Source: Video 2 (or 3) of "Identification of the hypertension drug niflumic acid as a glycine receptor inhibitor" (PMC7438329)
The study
The authors screen about 1,000 drugs and active compounds on wild-type zebrafish embryos by touching them and watching how they move, looking for compounds that act on glycine receptors, which mediate inhibitory signalling in the spinal cord and brainstem. Candidates are then tested on receptors expressed in frog oocytes.

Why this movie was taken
It records the touch response in one of the drug treatments, for comparison with a 1% DMSO control. Strychnine and picrotoxin are both known glycine receptor blockers. A single 48 hpf embryo, exposed to the drug for 30 min beforehand, is filmed under a dissection microscope in transmitted light, with no fluorescent marker. The touch is delivered to the tail with forceps. The methods give 200 frames per second, a figure legend says 100 Hz; the interval in this file is not stated. One panel, no scale bar or clock.

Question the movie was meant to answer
How does a drug-treated embryo move, and what shape does its body take, before, during and after a touch to the tail?

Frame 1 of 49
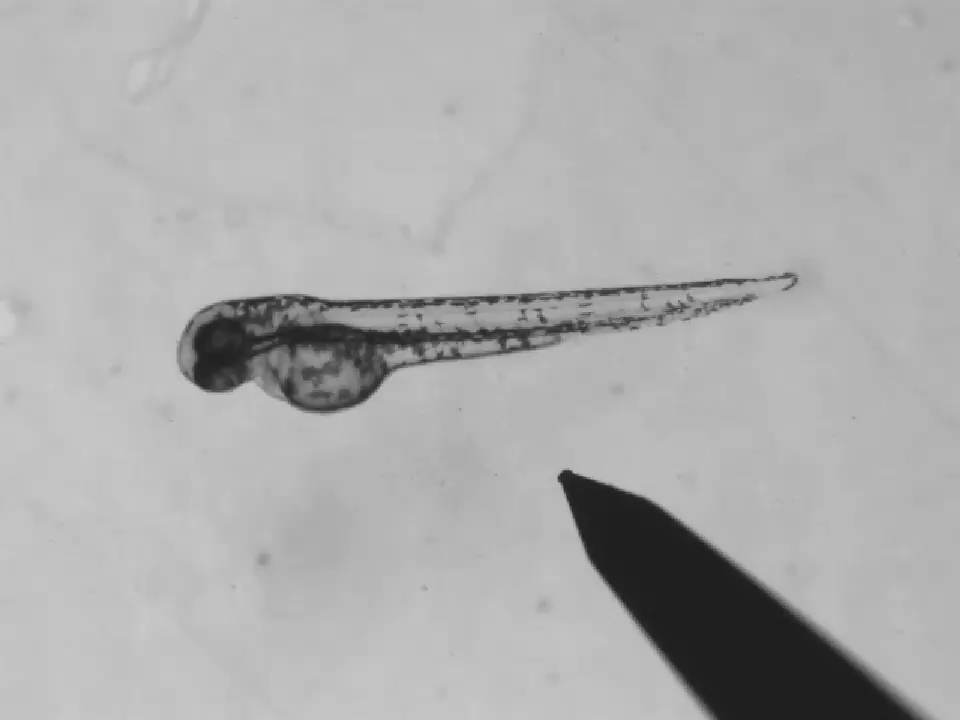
The subject is the escape circuit of a 48-hour zebrafish embryo, which turns a touch into left-right bending. From other work, Rohon-Beard sensory neurons in the spinal cord detect touch on the trunk and tail skin. They excite spinal interneurons and hindbrain reticulospinal cells, which drive motor neurons and the segmented muscle on either side of the notochord. Glycinergic commissural interneurons cross the midline and silence the opposite side, so one flank contracts while the other relaxes. A normal embryo therefore makes a fast bend, then alternating tail beats that carry it away.

Strychnine or picrotoxin should weaken that crossed inhibition, and the touch tests what remains. In fish lacking functional glycine receptors, both sides contract together and the trunk shortens instead of bending, but whether that happens here remains to be seen.

The embryo now lies on its side with its trunk and tail nearly straight, the rows of melanophores running smoothly along the body above the yolk and its extension. The forceps are clear of the skin, so this is the pre-touch state. After 30 minutes in drug the axis shows no coil or obvious shortening, so the treatment is not holding the muscles in strong contraction at this moment. One frame cannot show whether spontaneous movements occur.

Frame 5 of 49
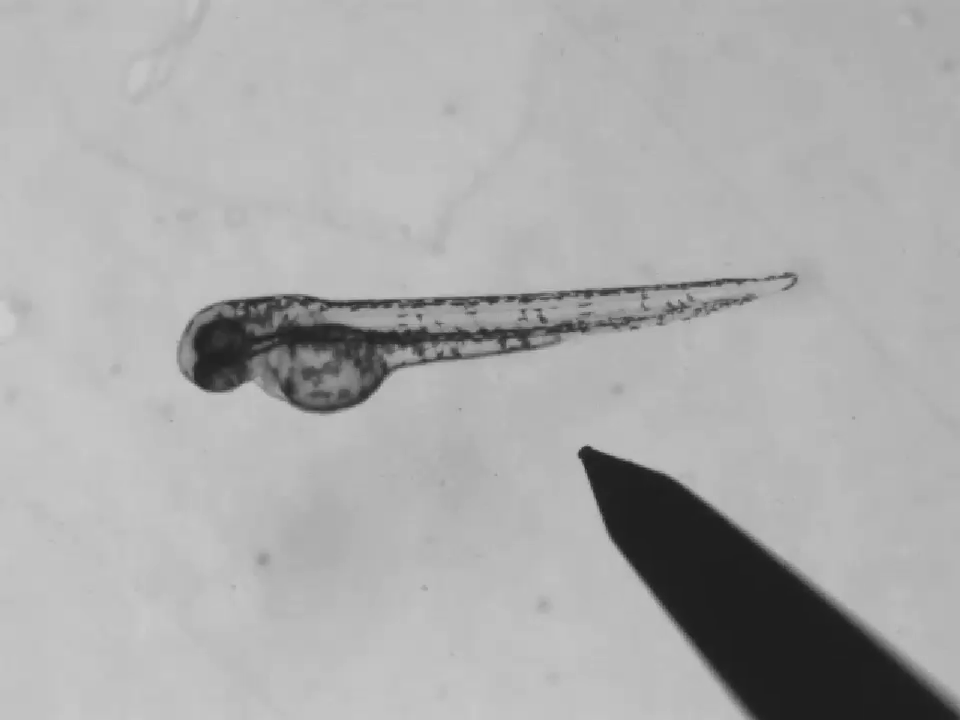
The embryo's motor system stays quiet over these five frames: the head, yolk and every melanophore row hold their positions while the forceps move toward the tail without reaching the skin. The touch-sensing neurons have therefore had no contact to report, and the approach itself, through sight or water movement, evokes no visible response.

This stillness adds a little to the first note. Losing glycinergic inhibition could in principle let spinal circuits fire on their own, yet no twitch or bend appears here. Probably the drug has removed a brake without supplying a drive, so motor neurons still need sensory excitation before they fire strongly. The interval is short, however, and spontaneous movements at this age are infrequent even in untreated fish, so rare drug-induced bouts are not excluded. The straight, full-length trunk gives a resting reference against which any bending or shortening after the touch can be judged.

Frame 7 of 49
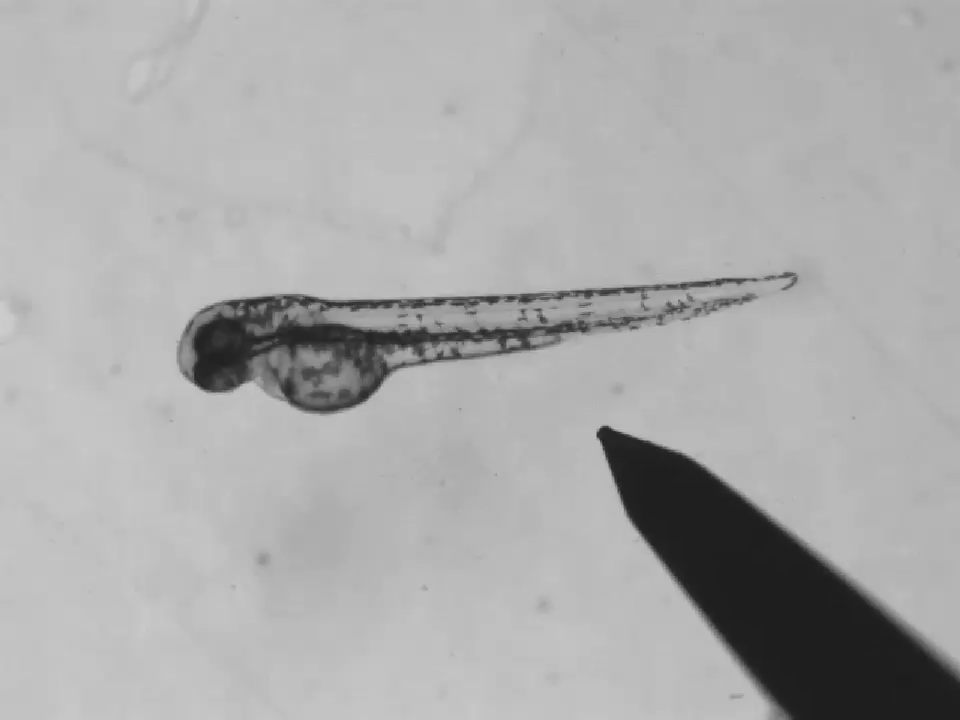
The embryo's escape circuit is still at rest: trunk, tail and yolk keep the same outline and length in all three frames, while the forceps come closer to the ventral side of the tail but remain clear of the skin. With no contact, the Rohon-Beard endings have nothing to report, and the motor neurons on both sides stay below the level that would visibly shorten the muscle.

This extends the quiet baseline slightly without changing its meaning. Any water pushed ahead of the forceps has not triggered a response, so even with glycinergic inhibition presumably reduced, the circuit is not so excitable that such a weak stimulus sets it off. The silence cannot show whether the left-right brake is intact, because that brake matters only once one side is driven, which awaits the touch.

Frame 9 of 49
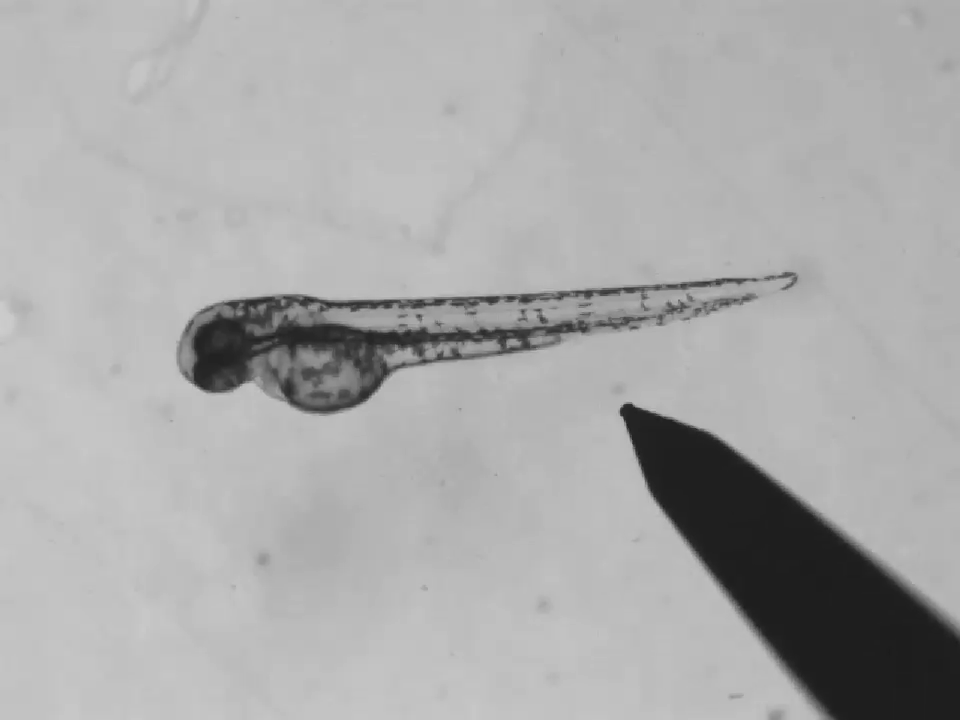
The embryo did not visibly change: its trunk, tail tip, yolk and melanophore rows stay in place while the forceps draw nearer to the ventral side of the tail, still short of the skin. Muscle on both flanks therefore remains at its resting length, and the touch neurons still have no contact to signal.

The continued quiet fits a circuit waiting for sensory drive, as proposed earlier, but stillness alone cannot distinguish blocked glycine receptors from working ones, since an untreated embryo of this age also rests between touches. Nor does it show that the motor system can still respond; a paralysed fish would look the same. The coming contact has to settle both points.

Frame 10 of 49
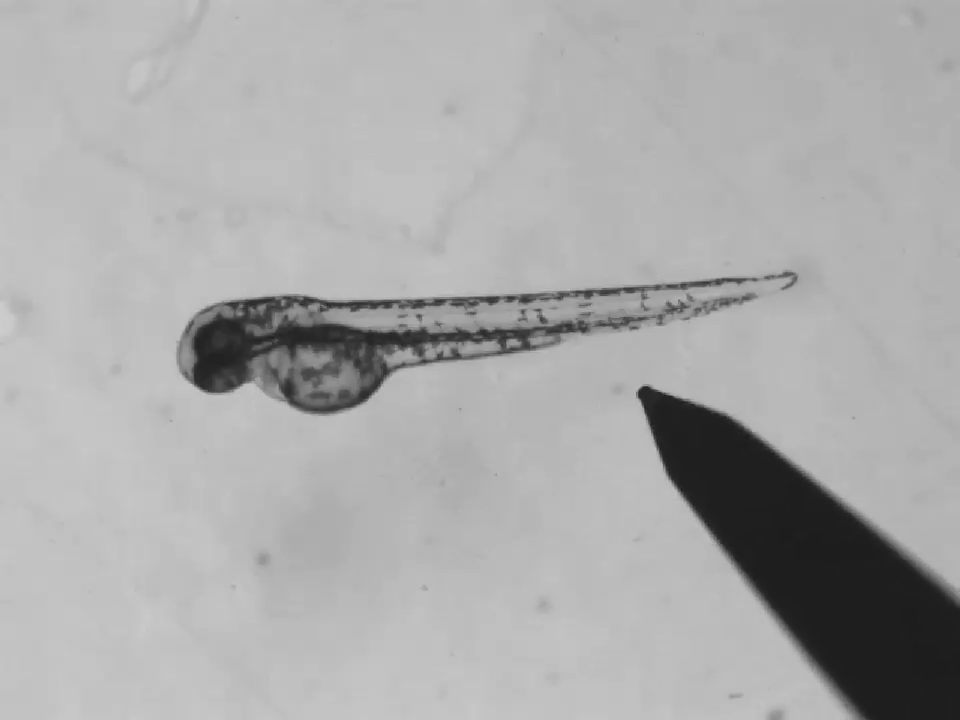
The embryo's motor system did not visibly respond: trunk, tail, yolk and melanophore rows keep their positions and length while the forceps tip advances toward the ventral side of the tail and along it toward the tail end, with clear water still between metal and skin. The touch neurons in the tail skin still have no contact to signal, so both flanks stay relaxed.

This tells us only that the resting state holds right up to the stimulus. Any movement that follows contact can therefore be compared with a straight, full-length body, rather than with one already twitching or partly contracted.

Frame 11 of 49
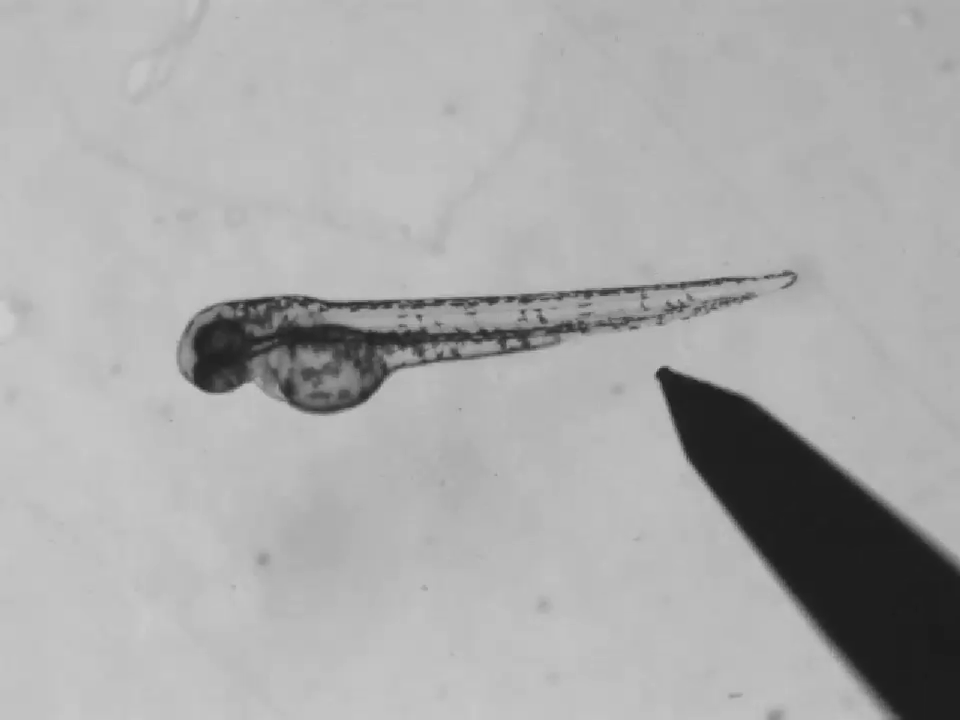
The embryo did not visibly change: head, yolk, tail tip and the melanophore rows along the trunk hold the same positions and spacing while the forceps tip moves nearer the ventral side of the tail, past the end of the yolk extension, with clear water still between it and the skin. The muscle on both flanks therefore stays at resting length, and the touch neurons in the tail skin have had no contact to report.

The quiet baseline simply extends by one more frame, and it still cannot tell blocked glycine receptors from working ones. The tip is now heading for the tail behind the yolk extension, where Rohon-Beard endings would be expected to carry the signal into the spinal cord, so the first informative event should be whatever the trunk does once the skin is touched.

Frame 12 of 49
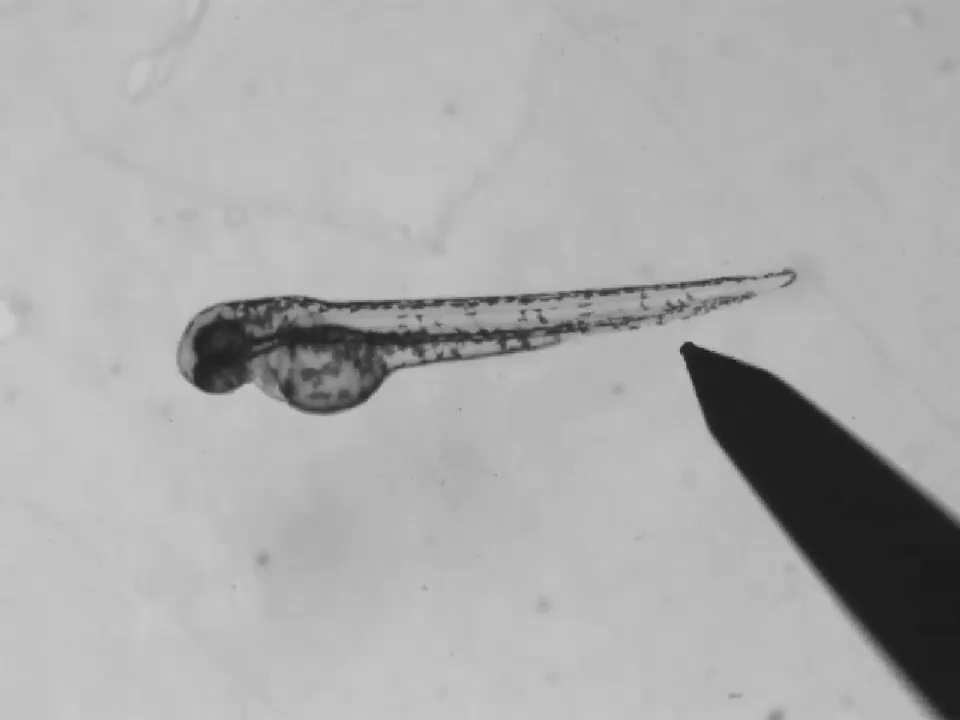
The embryo's motor system still shows no output, but the body has begun to tilt very slightly as the forceps close on the ventral tail. The tail tip has drifted dorsally by about half a percent of body length while the head and yolk sink by less, so the body pivots almost stiffly about its middle. Neither flank bends and the melanophore rows keep their spacing, which fits being pushed from outside better than muscle contraction.

The metal is still short of the pigmented edge. At this age, however, a thin, transparent median fin fold extends beyond the pigmented muscle, and its edge is hard to see in transmitted light. The push therefore probably comes either from water moved by the forceps or from a first brush with the fold. Sensory endings are known to supply the fold too, so the touch input may already be starting. The lack of a response says nothing yet about the left-right brake.

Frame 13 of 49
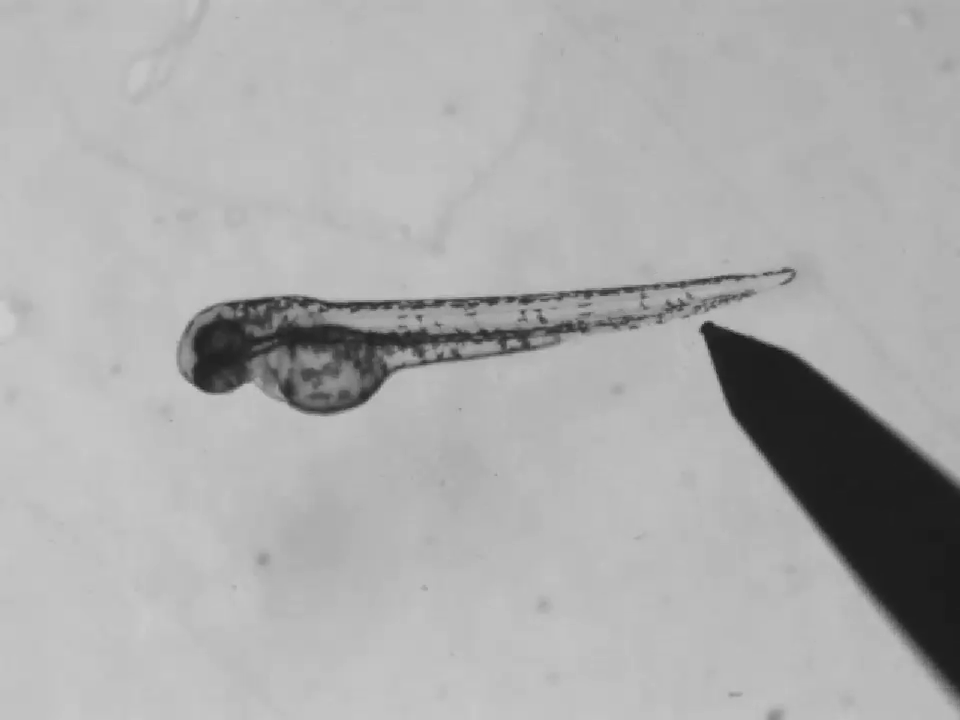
The embryo's muscle still shows no response, but the forceps tip now lies just beneath the pigmented ventral edge of the tail and the slight passive tilt has grown. The tail tip is about 0.8% of a body length dorsal of its resting place, and the head and yolk have sunk a little, while the melanophore rows keep their spacing and the trunk neither bends nor shortens. At this distance the metal probably presses on the transparent fin fold or pushes water ahead of it, unless it sits at a different depth, which a view from above cannot exclude.

If the fold has been touched, sensory endings there may already be firing. In other work, touch-evoked bends at this age begin within roughly ten to a few tens of milliseconds, as signals pass through spinal and hindbrain neurons to muscle. With the frame interval unknown, a trunk without contraction could mean that signals are in transit or that the stimulus is too weak. It does not yet indicate a failed response.

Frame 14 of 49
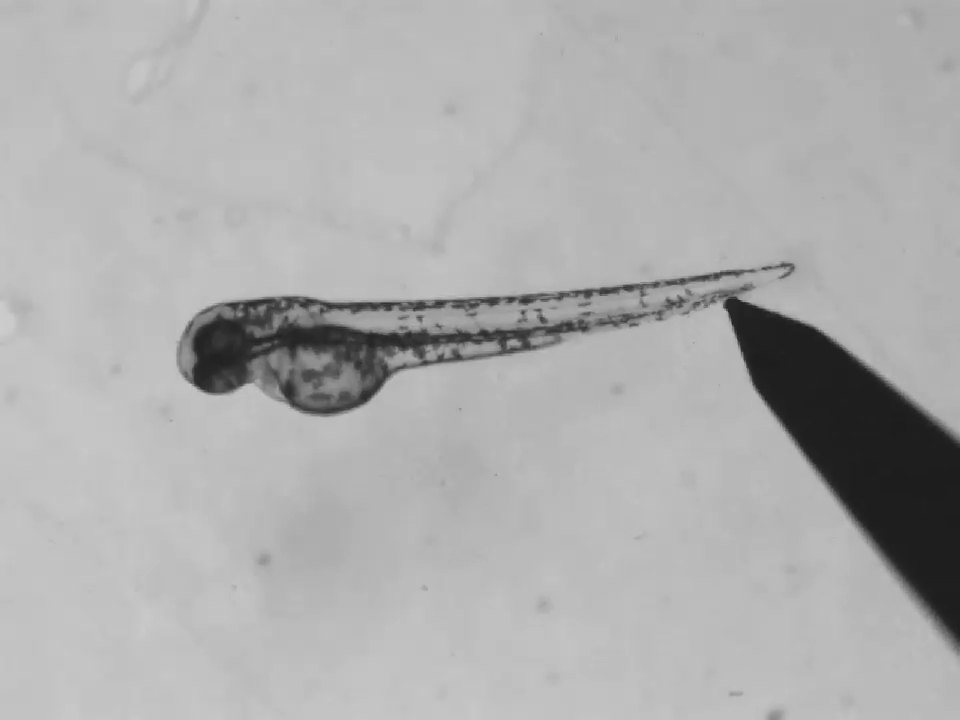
The forceps have now probably delivered the touch: the tip meets the pigmented ventral edge near the tail end, and the last part of the tail has shifted slightly dorsally, away from the metal. The head, yolk and front trunk stay put. A displacement this small, confined to the tail and directed away from the tip, fits a passive push better than muscle contraction, and the body has not measurably shortened.

Rohon-Beard endings in the tail skin are now probably being deformed and firing, exciting spinal interneurons and, through ascending paths, the hindbrain. Whether motor neurons have yet been recruited cannot be seen.

Because the embryo lies on its side, a normal left-right bend would first carry the tail toward or away from the viewer, so foreshortening could mimic true shortening. Simultaneous contraction of both flanks should instead draw the melanophore rows closer together or buckle the trunk, which is what to check next.

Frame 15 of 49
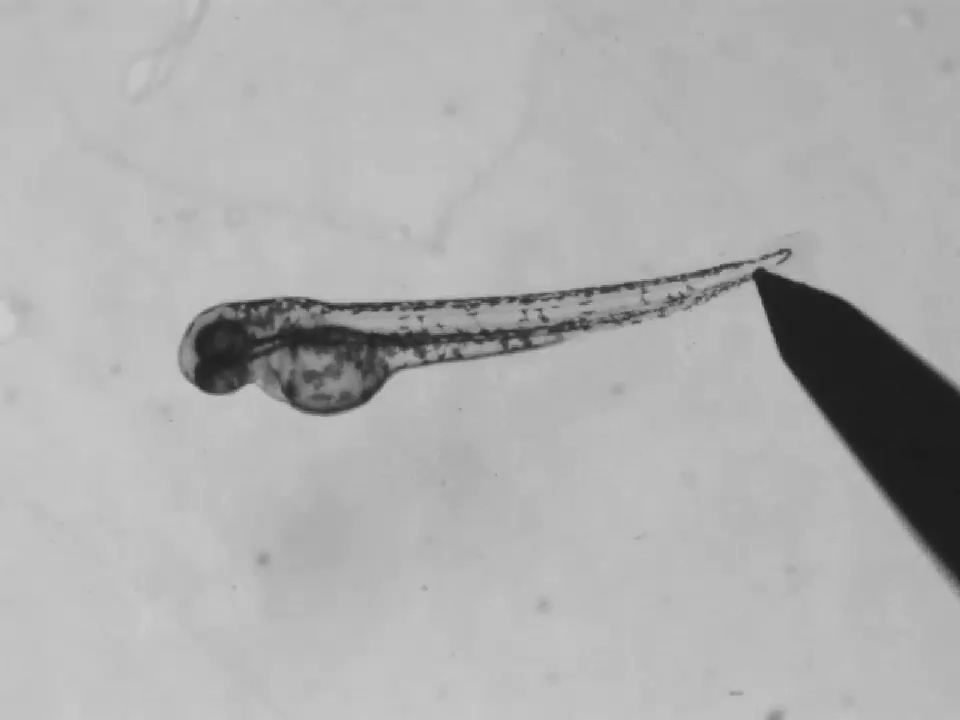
The embryo's tail is now clearly being deformed by the forceps, which confirms the contact that was only probable one frame ago. The metal has slid along the ventral edge toward the tail end and lifted it dorsally, so the tail behind the yolk extension curves smoothly upward while the head, yolk and front trunk stay almost in place. The bend follows the metal and lies in the dorsoventral plane, whereas left-right muscle contraction would mainly swing the tail toward or away from the viewer. It is therefore best read as passive bending of a flexible notochord and muscle, not yet an escape movement.

The melanophore rows along the trunk keep their spacing, so simultaneous contraction of both flanks is not visible either. Rohon-Beard endings along the stroked skin are probably firing strongly, and their signals may already be reaching spinal and hindbrain neurons, but no motor output shows yet.

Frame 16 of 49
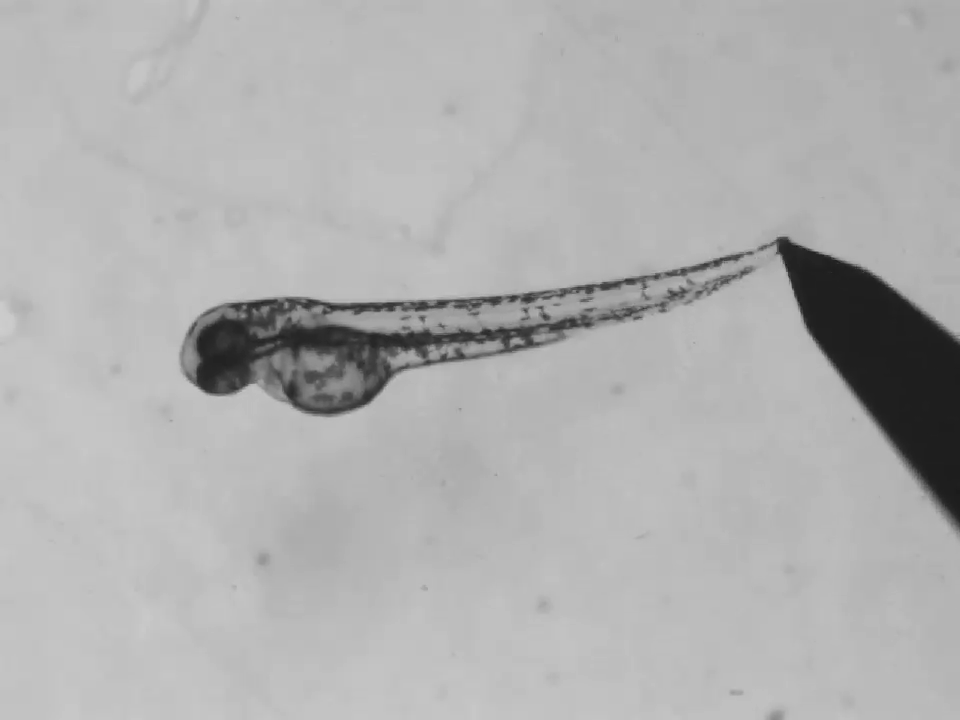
The embryo's tail is still being bent passively while its motor system shows no clear output. The forceps have slid to the very end of the tail and now cover its tip, and the part just in front has risen slightly further dorsally, continuing the curve that began with contact. The head, yolk and front trunk have all shifted tailward together, by less than half a percent of body length, and the melanophores between them keep their spacing. A shared shift without shortening fits a gentle tow by the forceps better than early contraction, which should draw these parts closer to one another.

The moving metal probably stimulates new Rohon-Beard endings as it crosses fresh skin, adding to the excitation already reaching spinal and hindbrain neurons. With the frame interval unknown, the lack of contraction can still reflect ordinary conduction and synaptic delay. It is not evidence of paralysis, nor of how well glycinergic inhibition works. The hidden tail tip also means that body length is best judged from the melanophore rows for now.

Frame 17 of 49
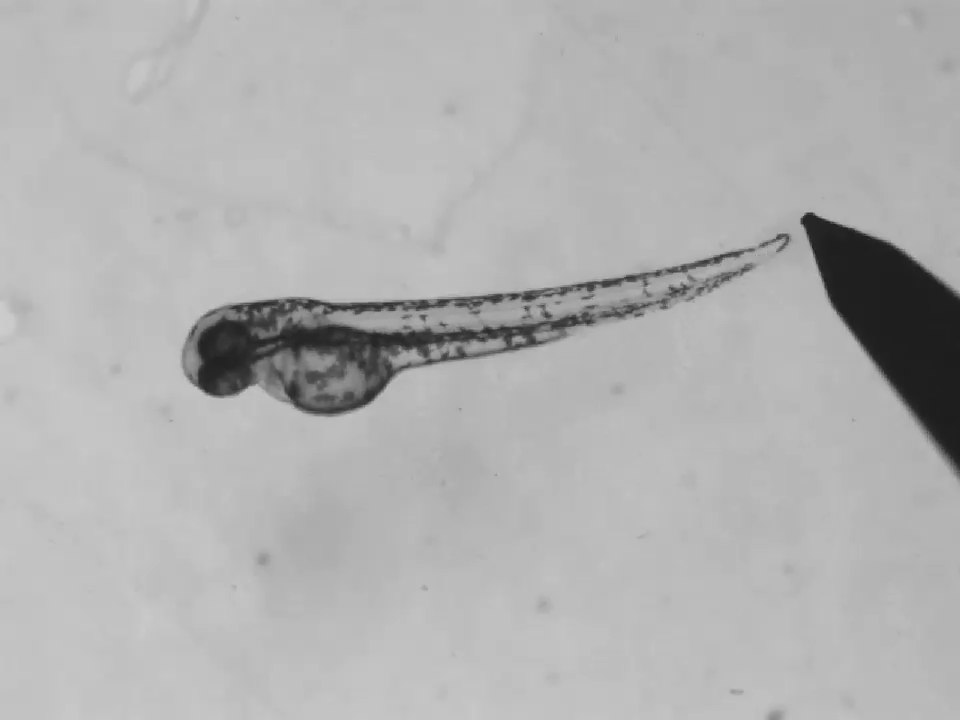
The stimulus is ending and the embryo's touch circuit now has its input, but no definite motor output is visible. The forceps have moved past the tail and uncovered its pigmented end, although the transparent fin fold could still be touching the metal. The tail keeps its dorsal curve instead of springing back. With so little time since release, this probably reflects slow elastic recoil of the notochord and muscle against the water, but early muscle tension holding the curve is also possible.

Head, yolk and trunk have been drawn a little further tailward together, now by almost 1% of body length in all, and the melanophore rows between them keep their spacing. The forceps have therefore towed the body, and the flanks have not begun to shorten. The head has also tipped very slightly ventrally. Pigment at the tail end makes a small hook, which may just be the normal outline of the tip. From here, any new bending or shortening is harder to blame on the forceps and more likely to come from the embryo's own muscle.

